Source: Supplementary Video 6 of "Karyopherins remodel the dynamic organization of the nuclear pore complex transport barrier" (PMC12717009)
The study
The authors isolate NPCs from budding yeast, place them on mica in buffer and image the central channel with high-speed atomic force microscopy (HS-AFM), in which an oscillating sharp tip gently taps the surface. The channel holds disordered FG domains anchored to the ring-shaped scaffold.

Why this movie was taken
It shows one NPC from a mutant, Nsp1FGx2, whose Nsp1 carries a doubled FG region, raising the theoretical FG-repeat concentration about 30% above wild type. This NPC has a central plug (CP), a dense amorphous structure in the channel; the magenta arrow marks it. There is no fluorescence: colour is height, from -20 nm (black) through blue, cyan, green, yellow and red to 5 nm (white), set relative to the scaffold. Single cropped, smoothed view; the tip scans along horizontal lines, so different lines are recorded at slightly different times. 150 ms per frame, clock 0 to 10.05 s, real-time playback. Scale bar 10 nm.

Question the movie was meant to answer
How do the FG domains and the CP behave over time in the channel of this mutant?

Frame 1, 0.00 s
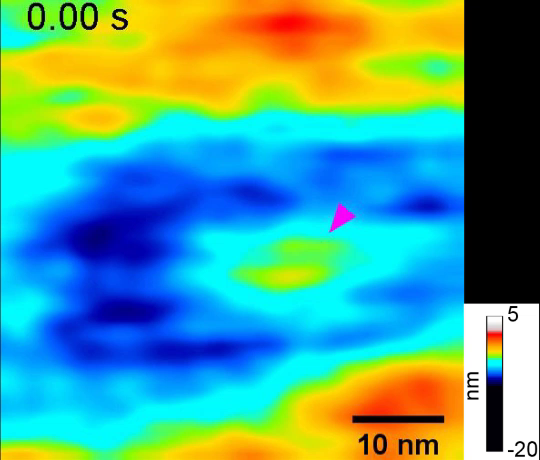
The nuclear pore complex is the gated passage between nucleus and cytoplasm. Its ring-shaped scaffold anchors FG nucleoporins, including Nsp1, whose disordered, Phe-Gly-rich chains reach into the channel. From other work, these chains hinder large inert molecules but bind transport receptors through many brief, weak contacts, so receptor-bound cargo crosses quickly. How the chains are organised inside the pore, as mobile polymers or as a more cohesive network, is debated. Here Nsp1's FG region is doubled, so the movie probes whether a more crowded, potentially stickier channel still moves, and how the central plug behaves within it.

At the start, the channel is unevenly filled. The scaffold rim stands highest along two opposite sides, and the lumen between them sinks several nanometres below it. The plug rises off-centre to within roughly 2–3 nm of the rim level, its crest about 15 nm across, with a lower shoulder around it. It could be condensed FG chains, trapped receptors and cargo, or both; height alone cannot tell. The deepest pockets, nearly 7 nm down, lie between the plug and one end of the lumen, separated by slightly raised bridges that are probably FG chains caught during the scan. Chains moving faster than the tip returns would be averaged or missed, so low areas need not be empty, and one frame cannot show motion.

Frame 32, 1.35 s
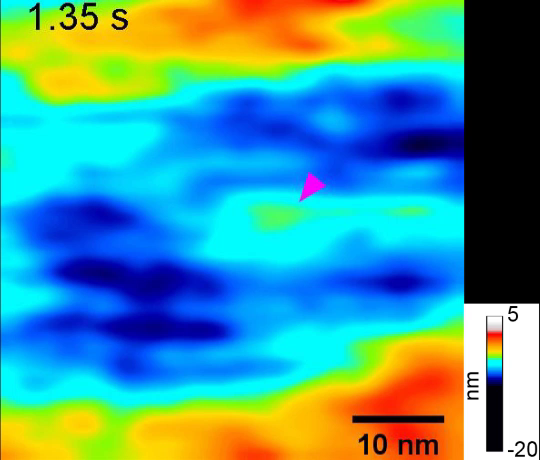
The channel is rearranging on a scale of tenths of a second, while the scaffold stays the high, more persistent frame around it. The plug takes part in this: its crest sinks by roughly 2 nm by 0.30 s, recovers unevenly, stands near rim height at 1.05 s, and is 1–1.5 nm lower by 1.35 s. It also swings sideways, moving about 8 nm across the lumen by 1.05 s, about 12 nm the other way by 1.20 s, and about 10 nm back by 1.35 s, while the scaffold edges shift by only 1–2 nm. This looks like fluctuation rather than steady loss, and suggests a soft assembly that shifts or deforms within the pore, although vertical movement and compression by the tip could look like the height changes.

Around it, the deep pockets open, fill and reopen on both sides of the plug, so no region remains a fixed hole. Thermally driven FG chains probably sweep through these spaces and make brief contacts with one another and the plug. A thin ridge now runs from the plug toward one end of the lumen and could be such a contact, but its alignment with the scan lines makes that uncertain. Even with doubled Nsp1 FG regions, the channel is therefore not visibly frozen.

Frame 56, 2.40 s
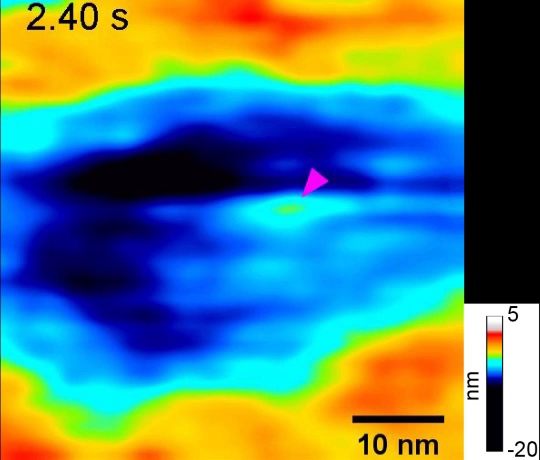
The central plug keeps wandering within the channel as well as fluctuating in height, as a loosely held, deformable assembly would. By 1.50 s its crest lies roughly 10 nm nearer one side wall, and by 1.65 s it is back near mid-channel, while the scaffold moves much less. It is a low mound at 1.80 s, a crest about 20 nm long near rim height at 1.95 s, and low again at 2.10 s. At 2.25 s hardly any peak stands out, but by 2.40 s a small one has returned, about 10 nm long and some 2 nm higher. Flexible FG tethers and reversible contacts probably allow such excursions without releasing it, though the tip could be pushing it.

The thin ridge seen at 1.35 s is gone by 1.50 s, so any contact it marked was brief. Pockets recur mostly toward one end of the lumen, and at 2.40 s they join a trough along one wall in one broad depression, in places about 8 nm below the scaffold reference. FG chains have probably retracted toward the plug and walls or moved too fast to register. A deep pocket at 1.50 s filled within one frame, so this need not be lasting loss.

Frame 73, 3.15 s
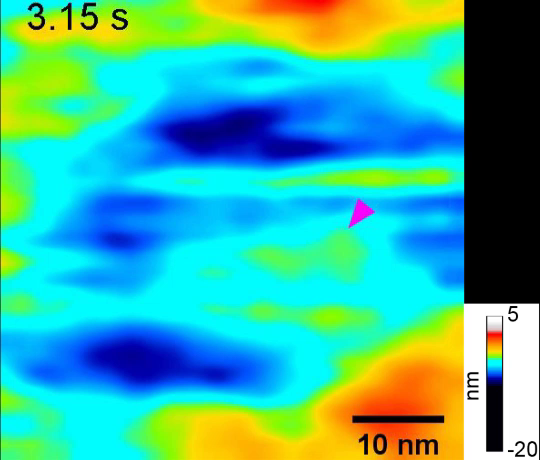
The FG-filled lumen swings from open to crowded within one frame, ending a depression that had kept one end largely open for about 0.6 s since 2.40 s. Until then the plug keeps roaming: its low crest shifts about 10 nm toward one side wall at 2.55 s and barely stands out among deep pockets at 2.70 s. It reappears nearer the opposite wall and about 15 nm farther along the lumen at 2.85 s, and gathers into a compact mid-channel peak at 3.00 s. Its mass probably loosens and regathers as FG contacts break and re-form, although scanning could catch it mid-motion.

By 3.15 s the plug is no longer a distinct peak but part of a broad raised region with several crests. Half of the lumen has risen by more than 1 nm and a quarter by more than 2 nm, most at the end that had been open, leaving separated pockets. FG chains may have spread between plug and walls, forming transient links. However, one side of the scaffold looks over 1 nm lower in the same frame, so imperfect tip tracking may have exaggerated this filling; one frame cannot establish a cohesive network.

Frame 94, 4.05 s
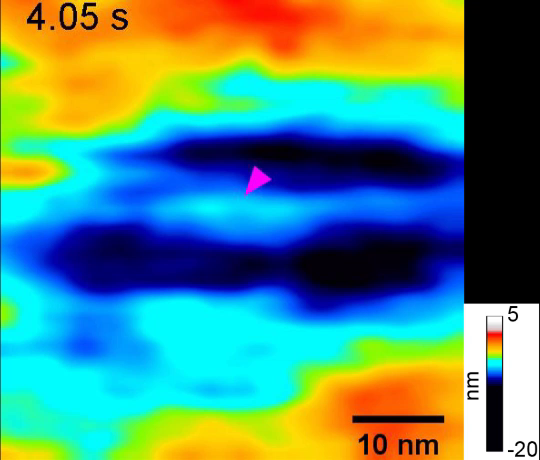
The plug disperses and regathers twice, and the crowded channel loosens again until deep gaps open beside it. At 3.30 s much of the lumen is still raised although the scaffold on one side has regained its height, so the filling seen at 3.15 s was probably not just poor tip tracking. By 3.45 s the plug has gathered into an oblique crest about 20 nm long. At 3.60 s that crest is gone, with nothing mid-channel higher than about 4 nm below the scaffold reference, and by 3.75 s a compact peak roughly 9 nm wide stands near rim height again. Such a collapse and return within two frames suits a loose, reversible cluster, or one that dips below the tip's view.

By 3.90 s the place where it stood has dropped about 3 nm and a low crest lies about 10 nm farther along the lumen; at 4.05 s the plug is a low ridge between two troughs over 8 nm deep, back by a similar distance. Meanwhile the pocket near one wall largely fills, so chains may have redistributed rather than left. Reversible FG contacts would explain this cycling, but plug tilting, vertical motion or tip compression could contribute.

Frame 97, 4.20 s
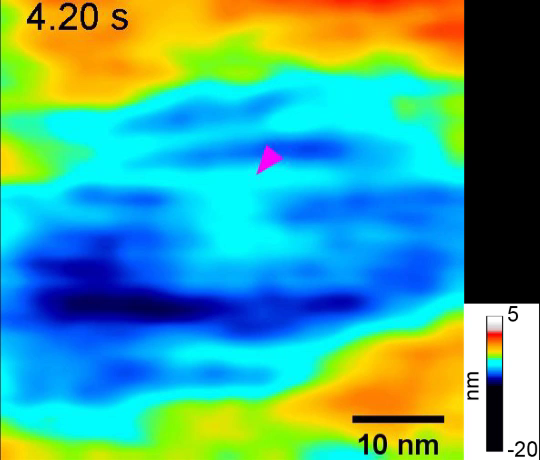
The FG-filled channel crowds again within one frame, so the twin troughs beside the plug at 4.05 s were another brief opening. The trough on one flank rises by at least 2–4 nm to a shallow furrow, and half of the opposite one fills too. The deepest remaining pocket lies about 4 nm closer to the wall and mostly at one end of the lumen. Both scaffold sides stay near their previous height, so poor tip tracking is a weaker explanation here than at 3.15 s.

The plug itself hardly rises. Its low ridge becomes a broad mound about 4 nm below the scaffold reference, merging with raised material toward one wall. This connection crosses many scan lines, so it is unlikely to be a single-line streak. FG chains probably extended back into the gaps and touched the plug, or slowed enough for the tip to register them; new arrivals and rearranged chains cannot be told apart.

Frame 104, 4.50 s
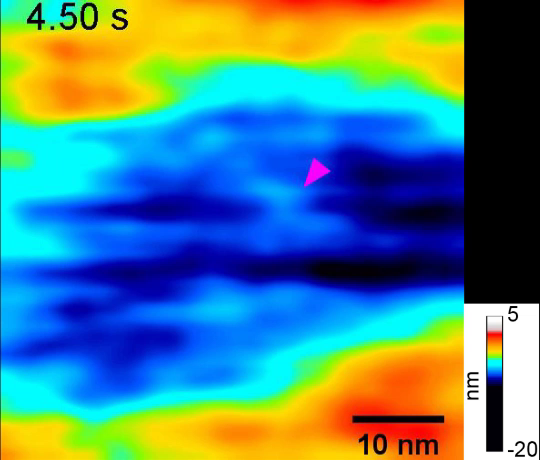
The plug spreads and then shrinks back, and the FG-filled lumen around it reopens within one frame. By 4.35 s the plug's mass has shifted about 8 nm along the lumen and forms a flat crest about 20 nm long, while a pocket nearly 8 nm deep opens on the side it vacated. By 4.50 s only a small low peak, roughly 5 nm below the scaffold reference, remains near mid-channel. Most of the area the crest covered has dropped by 2–3 nm, and the pocket on the vacated side has partly refilled.

The nearer scaffold side also falls by about 2.5 nm after standing unusually high at 4.35 s, so a height offset could account for some of the crest's drop. It cannot explain why the vacated pocket rises by nearly 2 nm at the same time, so FG chains and plug material probably did redistribute, or sank below the tip's view, as weak contacts broke. The crowding at 4.20 s was therefore short-lived. The scaffold's brief rise could be a flexible scaffold-associated part, or momentary tip tracking error.

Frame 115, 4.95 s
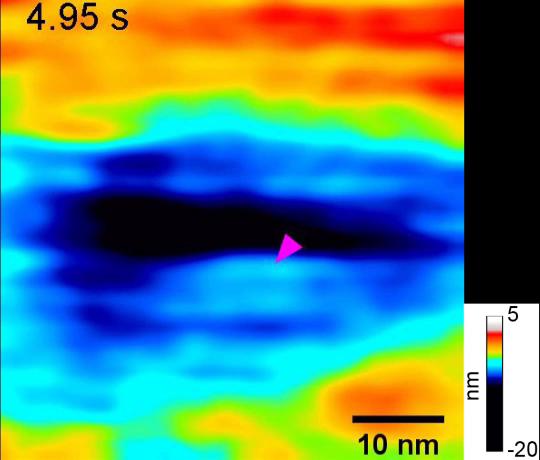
The plug's material regathers toward one wall, and the channel opens deeply on its other flank. At 4.65 s the plug is a faint low mound about 10 nm along the lumen from the small peak at 4.50 s, with the main trough on one flank. By 4.80 s two low ridges lie side by side and the opposite flank is deepening. At 4.95 s there is one broad mound, about 15 nm long and roughly 4 nm below the scaffold reference. The two ridges probably merged, though one may have sunk while the other swelled.

The new trough, over 8 nm deep and about 30 nm long, covers part of the place held by the upper ridge at 4.80 s. FG chains there have probably retracted, been drawn into the plug, or become too mobile to register. The areas nearer the two walls rise by only about 1 nm, so most of what left the trough did not visibly reappear there. The scaffold rises on one side and falls slightly on the other, so pore wobble or levelling may account for even that small filling.

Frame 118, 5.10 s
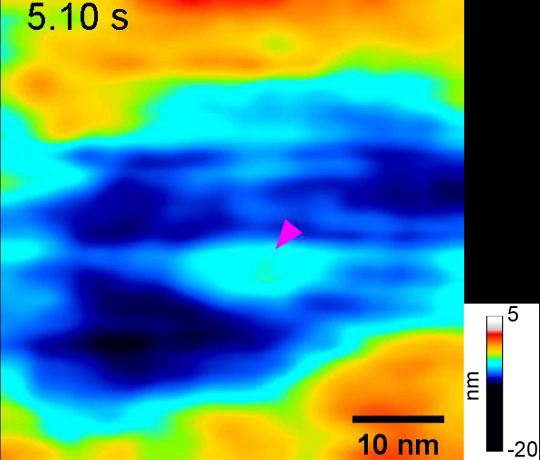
The FG-filled channel swaps its open side within one frame, while the plug tightens into a clearer mound between the two flanks. The trough that was over 8 nm deep at 4.95 s fills by roughly 1–3 nm and is crossed by uneven low bridges. The opposite flank drops by about 2–4 nm into a new pocket nearly 8 nm deep. The plug's crest, still about 15 nm long, rises about 1 nm and moves about 2 nm toward the flank that filled.

A uniform height offset cannot move the two flanks in opposite directions, and the scaffold beside the new pocket rises slightly rather than sinking, so tilt is a weak explanation. FG chains probably swung back into the old trough while those on the other side retracted or were drawn into the plug. Chains becoming too mobile to register could look the same. The thin ridge leaving the plug may be a tether, but it follows the scan lines.

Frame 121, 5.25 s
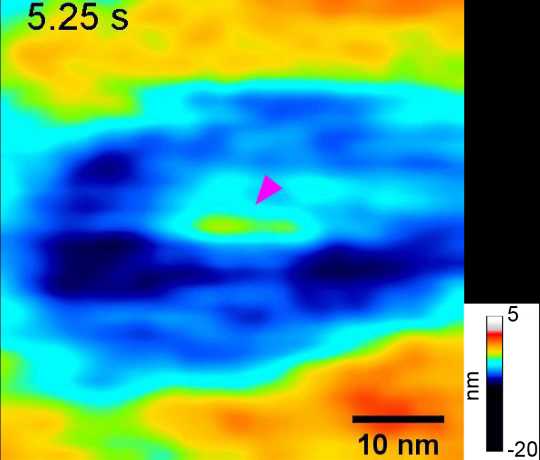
The plug rises and moves toward the flank that was already filling, while FG material closes the pocket along the opposite wall. Its crest gains roughly 1 nm, becoming a narrow double-peaked ridge about 12 nm long and about 2 nm below the scaffold reference, and shifts nearly 5 nm. The scaffold edges at one end of the pore move about 2–3 nm the same way, so drift or wobble explains part of this.

The filling flank rises another 2–3 nm and merges with the plug as a broad shelf, which suggests FG chains joining or contacting it. The wall pocket, nearly 8 nm deep at 5.10 s, fills by about 2 nm. Two new deep pockets open in the plug's wake, leaving it probably less connected on that side. Chains dragged along with the plug could account for this, as could chains there becoming too mobile to register. The thin ridge of 5.10 s is gone: one of the new pockets lies where it ran, and the plug now joins that end only through the broader shelf. If the ridge was a tether, it lasted no more than a frame or moved into the shelf.

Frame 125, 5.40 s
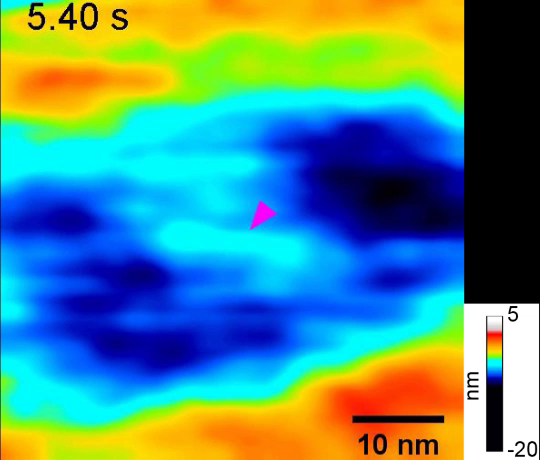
The FG-filled channel opens widely on the flank that had just joined the plug, so the shelf-like connection at 5.25 s was lost over half its length within one frame. That half drops by at least 4 nm into a trough over 8 nm deep and about 18 nm long, reaching the edge of the view. Toward the other end the same flank instead fills by up to about 4 nm and stays joined to the plug. The two deep pockets in the plug's wake also largely fill or break up, while new ones open nearer the opposite wall.

The plug's crest sinks about 1–2 nm and flattens to about 16 nm long. Its shift of about 1.5 nm matches movement of both scaffold walls, so it is probably drift. The nearby scaffold drops only about 1 nm, too little to explain the trough. FG contacts probably broke locally and the chains redistributed, though chains becoming too mobile to register could look the same.

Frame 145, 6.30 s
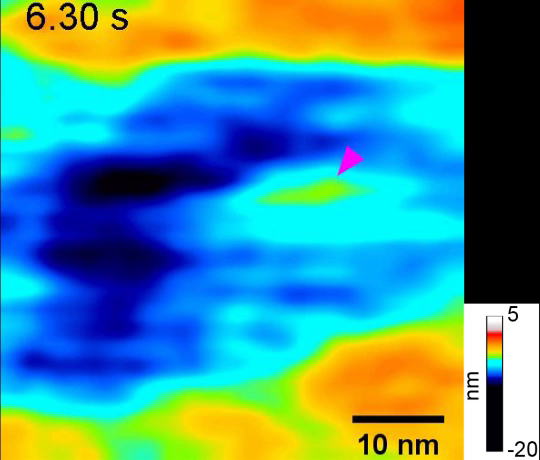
The plug first loosens, then moves to one end of the lumen and comes partly back, leaving the other end open. By 5.55 s the trough beside it has largely filled and its crest shrinks to a small peak in an unevenly crowded channel. At 5.70 s a low ridge lies about 8 nm nearer one wall, and at 5.85 s a small peak is back near mid-channel while a deep trough runs along that wall and FG material fills the opposite flank. A broad low mound spreads toward the far end at 6.00 s, and by 6.15 s a narrow ridge near rim height stands there, about 20 nm along the lumen from the 5.40 s crest. At 6.30 s it is a broad mound whose crest has returned about 11 nm, still some 10 nm along from 5.40 s and about 1 nm higher. Drift explains some of the sideways shift, but not these lengthwise moves.

The opposite end, about 8 nm deep in places at 6.30 s, stays open across much of the lumen from 6.00 s on. FG chains were probably drawn toward the plug, keeping it joined to material at its own end, though chains too mobile to register could also leave this gap.

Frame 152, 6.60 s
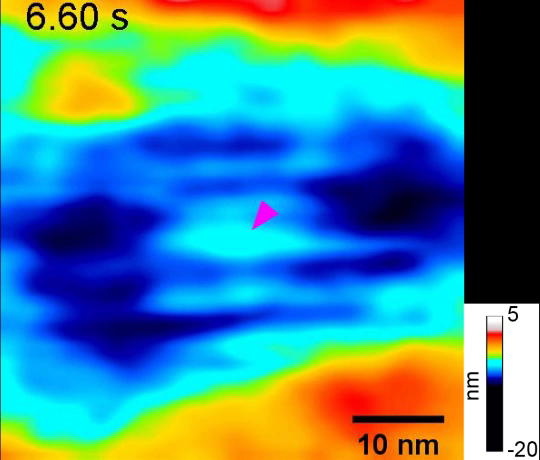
The plug leaves the crowded end of the lumen and returns to mid-channel, and the end it leaves opens behind it. At 6.45 s its crest has already sunk into a broad, low mound reaching toward one wall, while a pocket begins to form at the vacated end. By 6.60 s the plug is a narrower mound about 15 nm long, about 1 nm lower than at 6.30 s, and about 9 nm back along the lumen. It also lies about 5 nm nearer that wall, but scaffold movement of about 2 nm accounts for part of this.

Its link to material at its former end was therefore temporary: that area is now nearly 8 nm deep in places, although both scaffold sides have risen slightly. The other end remains open, with its deepest pockets rearranged, while FG material fills in along the opposite wall. Chains probably released the plug and regrouped, though faster chain motion or tip compression could contribute.

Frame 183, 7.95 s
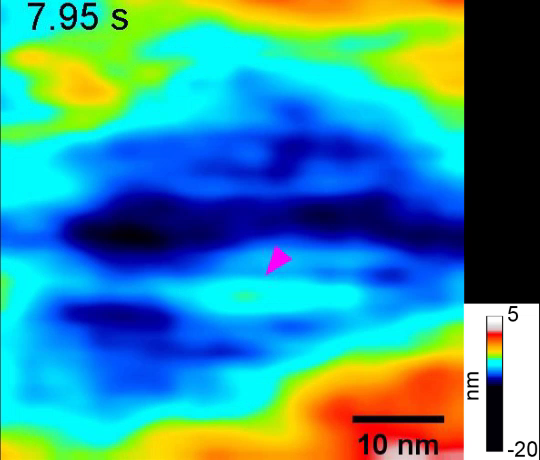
The plug makes repeated wide swings, sideways as large as any so far, yet stays in the channel, which fits a mobile, reversibly held assembly better than one fixed to a wall. It swells into a broad mound at 6.75 s and is a compact mound about 2 nm below the scaffold reference at 6.90 s. By 7.05 s it lies about 10 nm across, near one side wall, and at 7.20 s it is a small peak about 8 nm toward one end. At 7.50 s it is a narrow ridge back near that wall. By 7.65 s it lies roughly 12 nm across the lumen, although the scaffold shifts far less. It stays there at 7.95 s as an 18-nm ridge. One mass may have moved, or FG material may have dispersed while other material condensed opposite.

The end away from the plug, open since about 6.00 s, deepens most at 7.20 s, then is partly bridged by 7.95 s. Some openings thus outlast single-frame flickers. A trough now runs along most of the lumen, where chains probably withdrew or move too fast to register.

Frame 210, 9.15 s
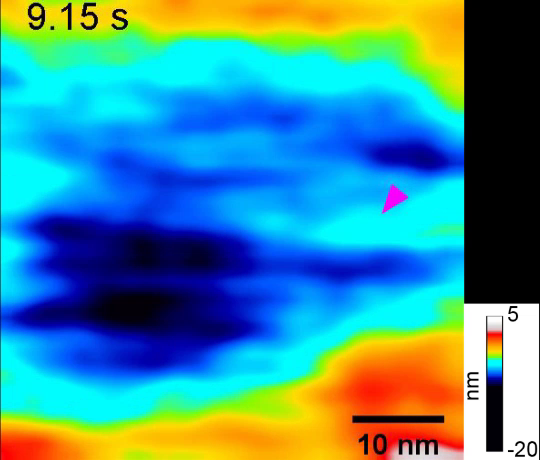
The plug disperses and regathers within the channel, then ends at one end of the lumen, leaving the opposite end open. By 8.10 s it is a compact mound about 7 nm back toward mid-channel, still joined by low material to the wall it had approached. It becomes two low ridges at 8.25 s, and remains split or multi-crested through 8.70 s. By 8.85 s raised material merges with a shelf along that wall, and at 9.00 s two low patches lie apart near mid-channel. At 9.15 s the crest lies 10–13 nm along the lumen and about 8 nm back across it from its 8.85 s place, far more than the scaffold moved. A loose, reversibly held cluster probably splits and reforms, though different material may be condensing in each place.

The far end stays deep for about a second, more than 8 nm in places, even as its bridges rearrange, while a trough on the flank opposite the earlier shelf fills by up to about 3 nm between 9.00 and 9.15 s. FG chains are probably unevenly shared between ends for that long, though fast chains may still sweep the gap unseen.

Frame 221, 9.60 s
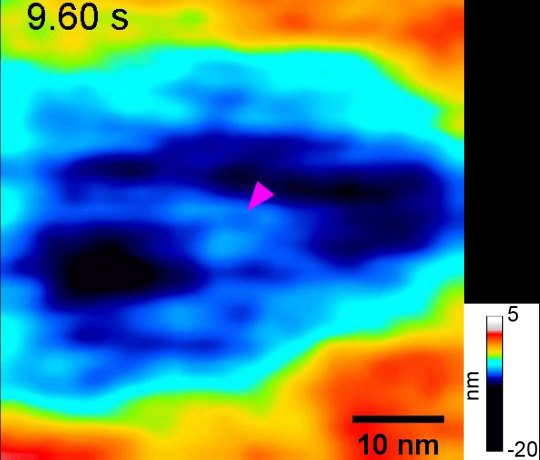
The plug condenses and rises, then collapses toward mid-channel, and FG material opens widely at the end it had occupied. By 9.30 s it is a compact mound whose crest has come about 10 nm back from that end, while the opposite end deepens beyond 8 nm across much of the lumen. By 9.45 s its crest stands about 2 nm below the scaffold reference and lies about 6–7 nm closer to one wall, amid crowded material. Its thin extension toward the open end follows the scan lines, so a tether is uncertain.

By 9.60 s only a small peak remains, about 3 nm lower and about 10 nm along the lumen. A trough over 8 nm deep in places now runs along the opposite flank into the former plug end, although the scaffold stays high. FG contacts probably loosened and let the material redistribute, though faster chains or tip compression could contribute. The far-end pocket persists, narrower, so the lopsided sharing has eased: both ends now have deep gaps.

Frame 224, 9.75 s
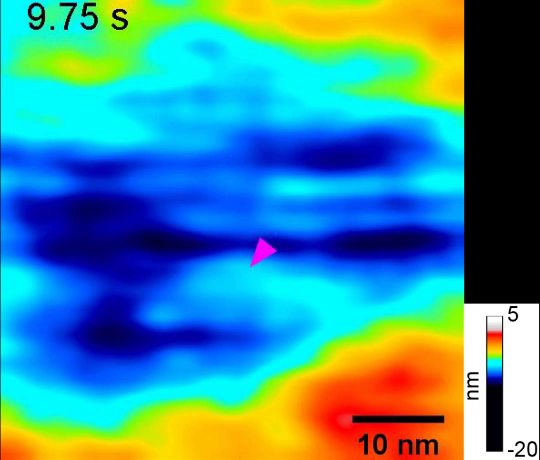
The plug spreads and joins FG material along one wall, while the wide opening on its other flank breaks up within one frame. The small peak at 9.60 s becomes a broad shelf about 1 nm higher, with its centre roughly 4–6 nm nearer that wall. The adjacent scaffold edge moves about 1–2 nm the same way, so drift explains only part of the shift. FG chains there probably made contact with the plug, or plug material spread onto them.

Opposite, raised strips divide the trough into narrower gaps, filling parts of it by several nanometres. The scaffold on that side sinks rather than rises, so a general height offset cannot explain the filling. However, the strips follow the scan lines, so they may be chains caught mid-motion rather than stable bridges. The persistent far-end pocket becomes shallower and splits, with a new gap nearer the plug's wall. Chains have probably redistributed there too, leaving that end open but reshaped.

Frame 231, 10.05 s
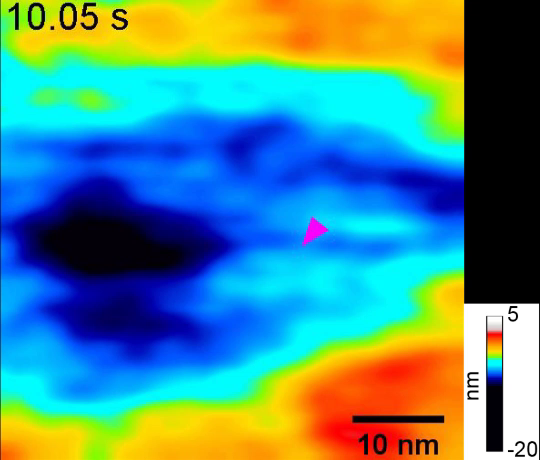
Raised material briefly sharpens into two ridges and then loosens again, while the far end of the channel opens deeply. By 9.90 s the plug's shelf has narrowed into a ridge about 1 nm higher, with a shallow furrow partly separating it from the wall. A second ridge stands about 10 nm away across the lumen, where raised strips lay at 9.75 s, so it may be FG material gathering there rather than a piece split from the plug. By 10.05 s both have sunk into a low, uneven mound, again joined to the wall. The ridges follow the scan lines, so they could also be one moving mass caught twice.

The far-end pockets merge by 9.90 s into a gap about 15 nm long and over 8 nm deep, which persists at 10.05 s although the nearby upper scaffold rises. The plug's end fills slightly, so the lopsided sharing that seemed to ease at 9.60 s has returned. FG contacts probably keep re-forming, though fast chains may go unregistered. Over 10 s this pore's plug neither froze nor clearly left.

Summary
The nuclear pore complex scaffold anchors disordered FG chains, which from other work form a selective barrier that transport receptors cross through brief, weak contacts. In this mutant, with Nsp1's FG region doubled, the channel kept reorganising for the full 10 s within a more persistent scaffold. The central plug began as an off-centre mound (0.00 s), collapsed and returned within two frames (3.45–3.75 s), sank to a low ridge between two deep troughs (4.05 s), ran about 20 nm along the lumen (5.40–6.15 s), crossed it by about 12 nm (7.50–7.65 s), and ended as a diffuse mound (10.05 s). Most of the height pattern was lost from one 150 ms frame to the next. A weaker, slower part remained: one end was largely open from 1.95 to 3.00 s and for most of the time after 6.00 s. Reversible contacts among FG chains, the plug and perhaps trapped cargo probably let material gather, spread and regather without leaving. Drift, tip compression and chains moving faster than the scan could account for part of these changes.

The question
The movie answers this partly. FG-filled areas remained dynamic: the crowding at 3.15 and 4.20 s was soon undone, and the open flank switched sides between 4.95 and 5.10 s. The central plug was mobile and deformable but recurrent, shown by its shifts at 1.05–1.35, 6.15–6.60 and 7.50–7.65 s, and its splitting at 8.25–8.70 s. This argues against a rigid, frozen network filling the channel, in line with earlier high-speed AFM showing pore centres moving in 100 ms or less [PMC10212546]. It does not exclude a weakly cohesive network. Single receptor–FG contacts last of the order of microseconds [PMC10212546], so shapes seen here must reflect many contacts or averages. Beside the study's plug-containing pores, this plug is the least distinct and most mobile. Near the marked position its crest lies about 3.4 nm below the scaffold reference and typically shifts 8 nm per frame, against about 1.6 nm and 3 nm in wild type, and 0.6 nm and 4 nm in ΔFG. With one pore of each, the added FG repeats cannot be named as the cause. Height reveals neither the plug's composition, single-chain speeds, nor transport selectivity.

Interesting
Averaged over the movie, one end of the lumen lies about 6 nm below the scaffold reference, against 5.4 nm at the other end and under 5 nm at the centre. FG anchoring may be uneven, or some nucleoporins lost during isolation. Confidence is moderate that the bias is real in this pore, low on cause. The wild-type and ΔFG pores also keep deep pockets in preferred places, so doubled FG regions need not cause it. Averaging many pores aligned to scaffold landmarks, with the scan direction rotated, would test it.

The plug region shows two ridges at 4.80, 8.25 and 9.90 s, then one mass. It could be a loose condensate or several cargo-bearing clusters. Confidence is low to moderate, since one moving mass could be scanned twice. Faster scanning, and pores stripped of receptors and cargo, would help.

At 7.95 s one scaffold wall is lower, and its inner edge lies up to about 5 nm farther out than at 5.25 s. Local scaffold flexing might widen the lumen. Confidence is low: this edge wanders by several nanometres throughout, and late in the movie this side sits about 1 nm lower and the other about 1 nm higher, as a slow tilt would produce. Repeat scans at lower force, and FG-deleted pores, would test whether chains influence this.

